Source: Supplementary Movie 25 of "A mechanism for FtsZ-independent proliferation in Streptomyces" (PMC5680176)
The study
The authors deleted ftsZ, the gene for the tubulin-like protein that directs cross-wall formation and cell division, in the filamentous, branching bacterium Streptomyces venezuelae. They film how wild-type and mutant mycelium respond to mechanical or enzymatic damage.

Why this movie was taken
It is one of a group of lysozyme-pulsing films of the ΔftsZ mutant (its own legend was not available; identified from its number and the text). Mechanically made fragments were loaded into a CellASIC ONIX microfluidic chamber and grown in TSB medium at about 32 °C. Four 20-min lysozyme pulses (two at 10, then two at 100 µg/ml) were given, with lysozyme-free medium between them. Lysozyme attacks the cell wall. Single greyscale transmitted-light panel, apparently phase contrast, with no fluorescent marker; in phase contrast intact cells look dark and lysed cells pale. 217 frames; a related movie was taken every 5 min, but the interval here is not confirmed. No clock or scale bar is visible in the two frames seen.

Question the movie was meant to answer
How does the mutant mycelium change over the course of the lysozyme pulses, when, and in which parts?

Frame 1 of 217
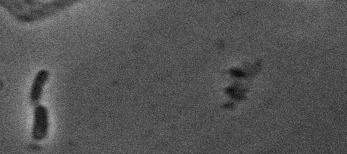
The organism is a *Streptomyces venezuelae* mycelium that lacks FtsZ. Streptomyces hyphae normally elongate at their tips, where the DivIVA-based polarity machinery directs new peptidoglycan synthesis, and they branch by setting up new tips along the side wall. In wild type, FtsZ rings guide occasional cross-walls that divide a hypha into compartments, so a local breach need not drain the whole mycelium. Without FtsZ those cross-walls are missing, and a fragment may share one largely continuous cytoplasm under turgor. Lysozyme cuts the peptidoglycan that resists this turgor. The pulses therefore ask whether damage empties the entire mutant mycelium or only parts of it, and whether surviving parts can regrow.

At the start, the clearest fragment consists of two short, uniformly dark segments lying end to end, so both apparently retain dense cytoplasm. The narrow paler gap between them could be a stretch of hypha emptied during mechanical shearing, or simply the space between two separate fragments; it is not evidence of a cross-wall. No long hyphae or branches extend from them yet. The smaller dark clump farther away may be damaged mycelium or debris, and the curved structure at the field's edge cannot be identified. One frame cannot show growth or a lysozyme response.

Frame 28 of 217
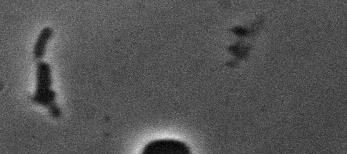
The lower segment has restarted growth after a lag, setting up new growth sites near its far end. It changes little through about frame 15, then darkens and swells slightly at that end by frames 19-23. By frame 28 it bears short bulges on both sides and a narrow, tube-like outgrowth. This fits new polarity sites, probably marked by DivIVA, directing local wall synthesis while turgor drives extension, so tip growth proceeds without FtsZ. Wall weakened by shearing or lysozyme could also bulge, but the slender tube and retained dark cytoplasm favour regulated growth over lysis.

The upper segment stays dark yet neither lengthens nor branches, so its dark contrast at the start did not establish that it could grow. The two segments' different behaviour suggests they are physiologically separate, though it does not show what separates them. The distant clump also does not grow, consistent with debris or inactive mycelium. No segment empties, and pulse timing cannot be read here.

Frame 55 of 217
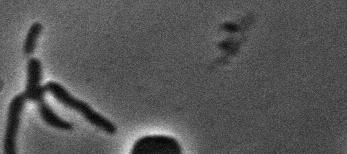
The lower segment has become a small branching mycelium, so tip growth and branching proceed without FtsZ. Its three outgrowths share the old stem, which scarcely lengthens, but they do not grow in step. The first tube leads until about frame 41, then nearly stalls, adding only a short, narrower tip by frame 55. The left bulge becomes a hypha that extends steadily out of view. The right bulge stays short until frame 41, then elongates quickly into a long hypha. The tips are probably controlled separately, each by its own DivIVA-based growth site, perhaps while drawing on shared cytoplasm. A lysozyme pulse would reach all three, so it does not easily explain one stalling alone.

The slender hyphae rule against the earlier bulges being mere wall failure. All visible branches stay dark, so nothing here shows lysis. The upper segment remains inert and looks slightly greyer, possibly losing content slowly, consistent with it being separate from the growing one.

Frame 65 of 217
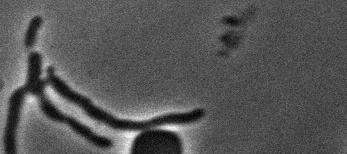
The mutant's tip-growth machinery is working at full pace, and the right hypha lengthens steadily through the whole interval. Its tip reaches the fixed curved structure, probably a chamber pillar, around frame 58, bends along its surface and grows on past it without an obvious pause. The older kinks stay in place behind the tip, so new wall is added at the apex. The obstacle probably just deflects the soft growing tip, while the stiffer wall behind preserves the bend.

The middle branch has resumed growth, so its earlier stall was temporary and the narrow tip I noted was its restart. A slight waist still marks that spot, perhaps where the growth site was rebuilt at the old apex. By frame 65, a short new branch emerges at the right hypha's basal bend, showing a fresh polarity site in older wall.

All visible growing hyphae stay dark, with no lysis or emptying, and the upper segment remains inert.

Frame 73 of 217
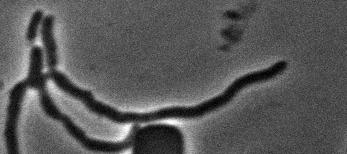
The mutant keeps extending from three visible tips, and the middle hypha now shows that its growth generates force. Its tip meets the pillar around frame 69 and elongation seems to continue, because the shaft behind it bows away from its neighbour and the space between them widens. By frames 72-73 the end curves up along the pillar's side. The likely mechanism is turgor-driven extension at a blocked apex, which puts the hypha in compression until it buckles and the tip slides. This qualifies my earlier point: older wall holds its shape when unloaded, but it is flexible enough to bend.

The new basal branch has become a proper hypha, extending back past the old stem to lie beside the inert segment, at roughly half the speed of the unobstructed right tip. A small shoulder midway along the right hypha sharpens by frame 73 and may be another branch site.

All growing hyphae stay dark and none lyses, so no lysozyme effect is evident yet.

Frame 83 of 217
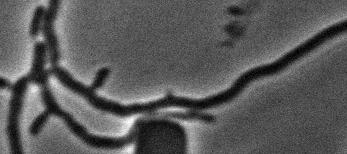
The mutant now builds its network mainly by lateral branching, while its existing tips keep growing. The shoulder on the right hypha was indeed a branch site: it stays short until about frame 78, then elongates quickly. A second branch leaves the middle hypha near its old waist from frames 75-76, another probably leaves the left hypha, and by frame 83 a spike appears on the right hypha's convex side above the pillar. In Streptomyces, DivIVA clusters left behind by growing tips can mature into branches, which would explain this staggered timing. Wall stress can also promote branching, but the right and basal tips run out of view without an obvious pause.

The middle tip squeezes between the pillar and the right hypha, levering that hypha away around frame 75, and emerges beyond by frame 83. Its thin, greyish look is probably confinement or defocus, since it keeps extending. No hypha lyses.

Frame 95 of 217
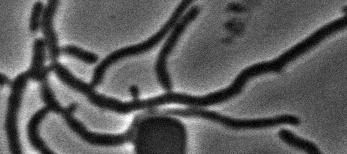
The mutant is making new growth sites faster than before, and each new branch turns into an active tip. The spike above the pillar grows into a full hypha within about six frames. By frame 95 fresh buds have appeared between the right hypha's two branches and on the middle hypha, a short branch has left the basal hypha, and a small bump marks the right hypha's far side. Without FtsZ, polarity sites, probably DivIVA-based, can still form repeatedly along older wall.

The right hypha's two branches meet around frame 89 without visibly fusing or stopping. Both turn outward and run almost side by side, while the later one bows near its base, again suggesting compression under tip force. This looks like mechanical deflection, though chemical avoidance is not excluded.

The middle hypha is dark and full-width beyond the pillar, supporting confinement or defocus, not lysis, for its pale stretch. Another hypha of unknown origin grows in toward it. Nothing empties, so no lysozyme effect is visible.

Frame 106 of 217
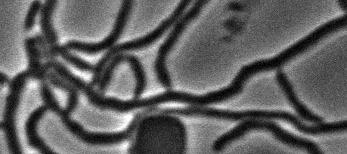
The mutant mycelium is filling its remaining space, and its tips now meet other hyphae almost as soon as they form. The short basal branch hits the right hypha's first branch near frame 97, bends sharply and leaves view by frame 102. The bud between the right hypha's branches meets the same hypha by frame 101-102, turns back and grows down beside it, closing a loop. The bump on the right hypha's far side becomes a branch that reaches the middle hypha by about frame 104 and slides along it. Repeated contact followed by continued growth favours mechanical deflection over the chemical avoidance I left open, with no visible fusion.

The middle hypha's bud turns back along the right hypha into the crowded base. By frame 106 the old stem and inert segment tilt outward, probably pushed by growth wedged between them. Grey patches there appear where hyphae squeeze together, so overlap or confinement is likelier than lysis. Dark contrast persists elsewhere, so no lysozyme damage is evident.

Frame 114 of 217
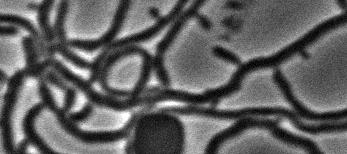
The mutant is launching branches in a burst along wall laid down earlier, so its growth sites are multiplying without FtsZ. A spur appears at the right hypha's bend around frame 109 and becomes a short hypha. By frame 113 buds mark that hypha farther out and both of its upper branches, and a short bridge probably links its lower side to the middle hypha. Accumulated DivIVA probably seeds these sites; a wall-stress response is possible, but pulse timing is unknown.

The looping branch grows round inside its own base, completing a coil by about frame 110. Its shaft bows out against the neighbouring branch, and by frame 114 the tip has probably squeezed past its base into the grey wedge beyond. Its own wall deflects it like any other obstacle.

Between frames 107 and 109 the inert segment swings away from the old stem, apparently pushed by a hypha growing out of the crowded base, which supports the two being separate fragments. No hypha visibly lyses.

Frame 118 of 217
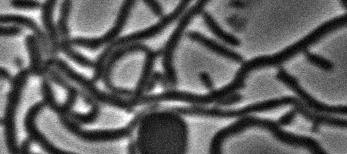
The mutant's new growth sites are now elongating together. The spur at the right hypha's bend and the buds on its two upper branches and outer stretch become straight, dark hyphae, the longest adding nearly one hyphal width per frame. Another bud appears near the bend by frame 116, so polarity sites are still maturing along old wall without FtsZ. The pale, narrow necks at several branch bases are probably constricted outlets, not evidence of cross-walls.

The supposed bridge to the middle hypha was a bud: by frame 118 it runs along its parent's underside without linking the two. A stub, probably from the hypha below, meets the middle hypha around frames 115-116. As it thickens and lengthens it seems to lever that hypha away, widening the gap, while a small spike forms nearby.

The coiling tip apparently emerges past its own base, where the neighbouring branch is displaced outward. Nothing visibly lyses, so no lysozyme effect is evident yet.

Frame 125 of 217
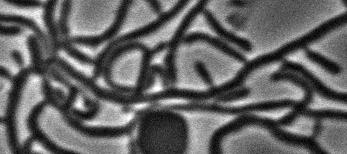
The right hypha's free tips stop elongating almost together, the first response shared across several branches. The buds on its outer stretch, on the branch above the pillar and near its bend lengthen through about frames 118-121, then hold nearly the same length to frame 125. Collision cannot explain all of this, because several of these tips have open space ahead. A shared cause is likelier: lysozyme weakening the wall, with a drop in turgor or a stress response halting tip growth. Another medium change is possible, since pulse timing is unknown.

Not every tip stops. The stub that had met the middle hypha emerges beyond it by frames 120-121 as a slender hypha, follows the lower branch toward its base and by frames 124-125 turns back on itself as a growing hook. A spur that appeared at the base of that branch about frame 119 is then hidden beside it. The hook probably belongs to the hypha below, so the arrest may follow mycelial identity.

The right hypha's bend straightens slightly. Hyphae remain dark and none empties, so this is growth arrest without visible lysis.

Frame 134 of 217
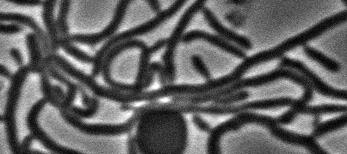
Growth arrest remains selective. The right hypha's stalled branches stay dark but add almost no length, while tips associated with the hypha below them grow vigorously. The hook reaches the right hypha around frame 128, slides along it past the arrested bud, and wedges toward the pillar at roughly one hyphal width or more per frame. It is the continuation of the stub that met the middle hypha earlier. The lower hypha also sends out a branch near frame 127 and a bud toward the pillar from frame 131.

Neighbours sharing the same medium behave differently, so a uniform lysozyme effect alone does not explain the arrest. The lower hypha may belong to a separate mycelium, since it grew in from outside the field. The stalled one, if its cytoplasm is continuous without cross-walls, may have lost turgor through a breach out of view, but this is a guess. The side branch of the hypha above the pillar hardly lengthens but appears to thicken, as a hypha might if its tip stalls while its wall still yields. The grey patch around the wedging tip is probably crowding or overlap, not lysis.

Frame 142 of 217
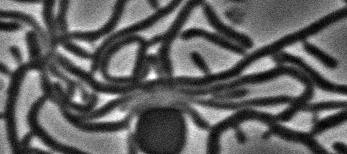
The growing hypha forces its way through the gap between the right hypha and the pillar, while the arrested mycelium beside it is only moved. The bright gaps there close between frames 134 and 137, a tip emerges on the far side at about frames 138-139, and by frames 141-142 it is a dark hypha reaching the crowded old base. It keeps up roughly one hyphal width per frame, probably faster once free. The right hypha and its coiled branch are lifted by about one width, so turgor-driven tip growth can displace a neighbouring network. The grey stretch above the pillar lies behind an advancing tip, so squeezing or defocus explains it better than lysis.

The lower hypha's bud reaches the pillar's edge, and two new buds appear on its opposite side by about frame 141. The arrested branches add no length yet stay dark, which argues against major leakage. It weakens my breach idea, though a modest turgor loss remains possible.

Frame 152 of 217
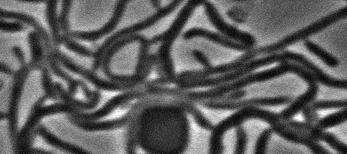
The growing mycelium keeps invading the arrested one, with at least four active tips. A second invader appears at frames 142-144 where the hook's bend lies against the base of the lower branch, probably as a side branch of the hook. It wedges between the right hypha and the earlier invader and advances at roughly one hyphal width per frame, so the right hypha is pried away. The first invader passes the old base, meets the middle hypha's side branch at frames 145-146, pushes it aside and is deflected down along the left hypha, out of view by frame 152. The lower hypha's two buds leave view by about frame 145, confirming sustained growth without FtsZ in the same medium.

Among the arrested branches, the one descending from the hypha above the pillar gains almost no length but swells, to about one and a half times its frame-118 width, and its tip is blunt and dark. At frames 149-152 another tip enters the triangular gap beside the lower hypha, leaving a grey band that probably reflects overlap.

By frame 152 the right hypha's pried stretch, the coil and the left hypha look thinner or greyer. Being squeezed out of focus could explain this, but slow content loss is now likely; nothing empties abruptly.

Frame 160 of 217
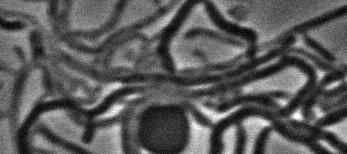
The arrested mycelium is losing its contents, but one of its own branches survives. The left hyphae, the coil, the tangle at the old base, the spur from the bend and the short bud above the right hypha fade to grey, most clearly from frames 152-155. Contrast around the coil falls by half by about frame 152 and among the upper-left hyphae by about frame 155. Outlines persist, suggesting leaky walls and gradual lysis rather than bursting. Undivided cytoplasm would let one breach spread widely; lysozyme weakening many sites could look similar. The right hypha's outer stretch still looks dark.

The branch above the pillar, which grew from the right hypha itself, stays fully dark down to its base while its parent pales. Its swollen side branch also stays dark and, after some 30 frames of arrest, sends a slender new tip toward the right hypha from about frames 155-157. A barrier at the branch base, or resealing there, would explain this, since the medium is shared. The old stem fades only slowly and the inert segment does not fade.

The invading mycelium also stays dark: its second invader passes the pillar by frames 156-160, and the first sprouts a side branch near the old base from about frame 157.

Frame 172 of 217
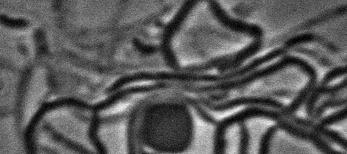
The lysis of the arrested mycelium now reaches the outer stretch of the right hypha. That stretch pales between about frames 162 and 168 and is only a faint outline by frame 172; the left hyphae and coil are reduced to traces by then, and the bud above the right hypha nearly vanishes. The outer part lost its contents about ten frames after the coil. This delay fits leakage through cytoplasm not divided by cross-walls, though separate local wall failures under lysozyme would look similar.

The branch above the pillar resumes growth amid its emptied parent. Its side branch's new tip reaches the right hypha's outline by about frames 161-164, turns and by frames 170-172 creeps back along it toward the pillar. The branch itself buds on its far side at about frames 164-166, and this becomes a hooked branch in space held by lysed hyphae; another bud starts by frame 172. A part of the first mycelium has therefore kept its cytoplasm and its polarity machinery, so loss was not total. Where it is sealed cannot be seen.

The inert segment also stays dark. The second invader reaches the first by frame 164, then makes no visible advance, probably blocked, hidden or arrested. The first invader's side branch leaves view.

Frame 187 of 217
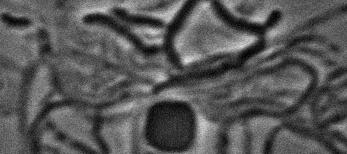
The second mycelium, which had been invading the first, now loses its contents too. Its contrast begins to fall around frames 174-178, then both invaders, their source hypha below and the connected arcs fade to grey together, reaching half-loss at about frames 182-184. The fade takes about as long as the first mycelium's, some 15 frames, but its parts are more closely synchronous: there is no late stretch within view. Such spread fits one breach draining cytoplasm undivided by cross-walls, though lysozyme weakening many wall sites at once is equally compatible with synchrony. The second invader's tip scarcely moved beforehand, so its stalling may have been arrest preceding lysis, as in the first mycelium.

The surviving branch of the first mycelium stays dark through this second loss. Its hooked branch and second bud lengthen steadily, the former by roughly half a hyphal width per frame. A new branch emerges at the side branch's sharp bend from frame 182, and the tip creeping along the emptied right hypha passes the branch's own base and reaches above the pillar. Polarised growth therefore continues in the piece that kept its cytoplasm, although it came from a mycelium that was otherwise lost.

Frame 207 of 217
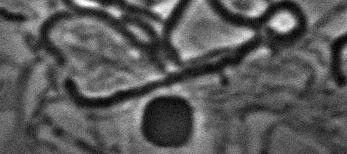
The surviving branch of the first mycelium recolonises the space left by lysed hyphae, its own parent included, with no sign of renewed arrest or leakage. The second mycelium's arcs fade to traces by about frames 192-200, completing its loss. Meanwhile the tip creeping along the old right hypha passes the pillar by frame 194, advances at roughly half a hyphal width per frame and turns sharply among the old walls at frames 200-204. The hooked branch curves round to the old stem, a dim remnant of the original fragment, at about frames 198-202 and pushes it aside. The emptied walls, having lost turgor, probably yield but can still deflect a tip.

The branch from the side branch's bend curls from frame 190 and meets its own base around frame 202, with no visible fusion. New branches arise near the hooked branch's base at frames 190 and 200, and beneath the creeping hypha by frame 204. Another dark hypha of unknown origin enters from beyond the lysed arcs. Polarity sites therefore keep forming without FtsZ. The inert segment is still dark, so keeping contents did not by itself permit growth. Survival of the branch probably needed a barrier between it and its leaking parent; pulse timing is still unknown.

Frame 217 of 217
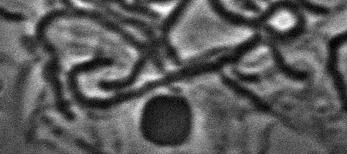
The surviving branch of the first mycelium ends the film as a vigorous new network, and its tips now mostly deflect one another. Around frames 209-210 the tip that had crept past the pillar meets the hooked branch and turns sharply back into the space inside the hook. The hooked branch slides down the outside. From frame 210 another hypha emerges from the crowded branch crossing, reaches the creeping hypha by about frame 214, then turns along it. None visibly fuses. The branch beneath that hypha becomes long, advancing roughly half a hyphal width per frame, and a second bud elongates near its base by frame 217. The hypha emerging below the loop from about frame 209 is either a new branch or the curling tip pushed past its own base.

Some crowded stretches look greyer, but continued tip growth favours squeezing or overlap over leakage. The emptied hyphae show no regrowth, so recovery in view comes mainly from the branch that stayed dark. Near-complete loss of two mycelia fits undivided cytoplasm spreading damage within each, and the survivor shows that the spread could stop, apparently at a branch base. The frames cannot show the breaches, the barrier or the pulse times.

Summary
Without FtsZ, the mutant still grew at its tips and branched, which probably relies on DivIVA-marked polarity sites and turgor. One of two initial fragments restarted by frame 28, carried three tips by frame 55 and branched repeatedly along older wall through frame 118. Tips pushed past the pillar and other hyphae without visible fusion. After about frame 120, the first mycelium stopped elongating but stayed dark, while a neighbour kept growing and pried it aside. Most of the first mycelium then faded to empty outlines (half-loss near frames 152-155, its outer stretch at about 162-168). The invading mycelium faded over a similar time, some 15 frames, with half-loss near frames 182-184.

One piece survived: the branch that had grown from the right hypha above the pillar at frame 83, with its side branch. It can be followed without a break, stayed dark while its parent emptied, restarted growth at about frames 155-165 and recolonised the space until frame 217. The inert second fragment also stayed dark but never grew. If frames are 5 min apart, as in the companion films of this treatment, the film lasts about 18 h.

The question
The movie answers when and where the mutant changed: elongation stopped at about frames 120-121, and two successive losses followed at about frames 147-172 and 174-192. Loss was extensive and gradual, with outlines persisting, and no emptied hypha visibly regrew; recovery in view came mainly from one surviving branch. Supplementary Movie 20, another ΔftsZ field given the same four pulses, shows a similar course: two losses with half-times near frames 164 and 179-181, and regrowth from a short side branch that stayed dark. If both films share a clock, the near-coincident second loss points to a common trigger such as a pulse, but the frames do not show the pulses, so neither loss can be assigned to a dose. Widespread emptying fits damage spreading through cytoplasm undivided by cross-walls, though simultaneous local wall failures could look the same. This film has no wild-type comparison. In Supplementary Movie 28, which starts from a spore-like body and so is probably wild type, single stretches of hypha pale at frames 62-70 while the adjoining stretches stay dark.

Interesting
First, growth stopped some 30 frames before visible emptying, and the surviving side branch thickened during the arrest. This could be turgor loss, a wall-stress response or wall weakening. I am confident of the order, not the cause. Turgor could be tested with osmotic shifts, and leakage with propidium iodide and cytoplasmic GFP, against logged pulse times.

Second, a branch outlived the hypha it grew from. I am confident of its lineage; the mechanism is a guess. It may have been sealed at its base before damage, or resealed as the parent leaked. Cross-membranes without cross-walls occur in an S. coelicolor ftsZ mutant, and about 29% of cross-membranes tested in a GFP-expressing S. coelicolor strain blocked GFP exchange [PMC4909990], but nothing here shows one at this site. Membrane dye, photobleaching of cytoplasmic GFP across branch bases, laser severing and electron tomography would test it, and comparing branch bases with unbranched stretches would show whether branch points favour survival.

Third, tips displaced whole hyphae and turned along obstacles, including their own bases. This suggests strong turgor-driven force with mechanical steering. I am fairly sure of the displacement, less so of the steering mechanism. Deformable pillars would measure force, DivIVA-GFP would show whether the growth site shifts on contact, and inert obstacles would separate contact from chemical cues.

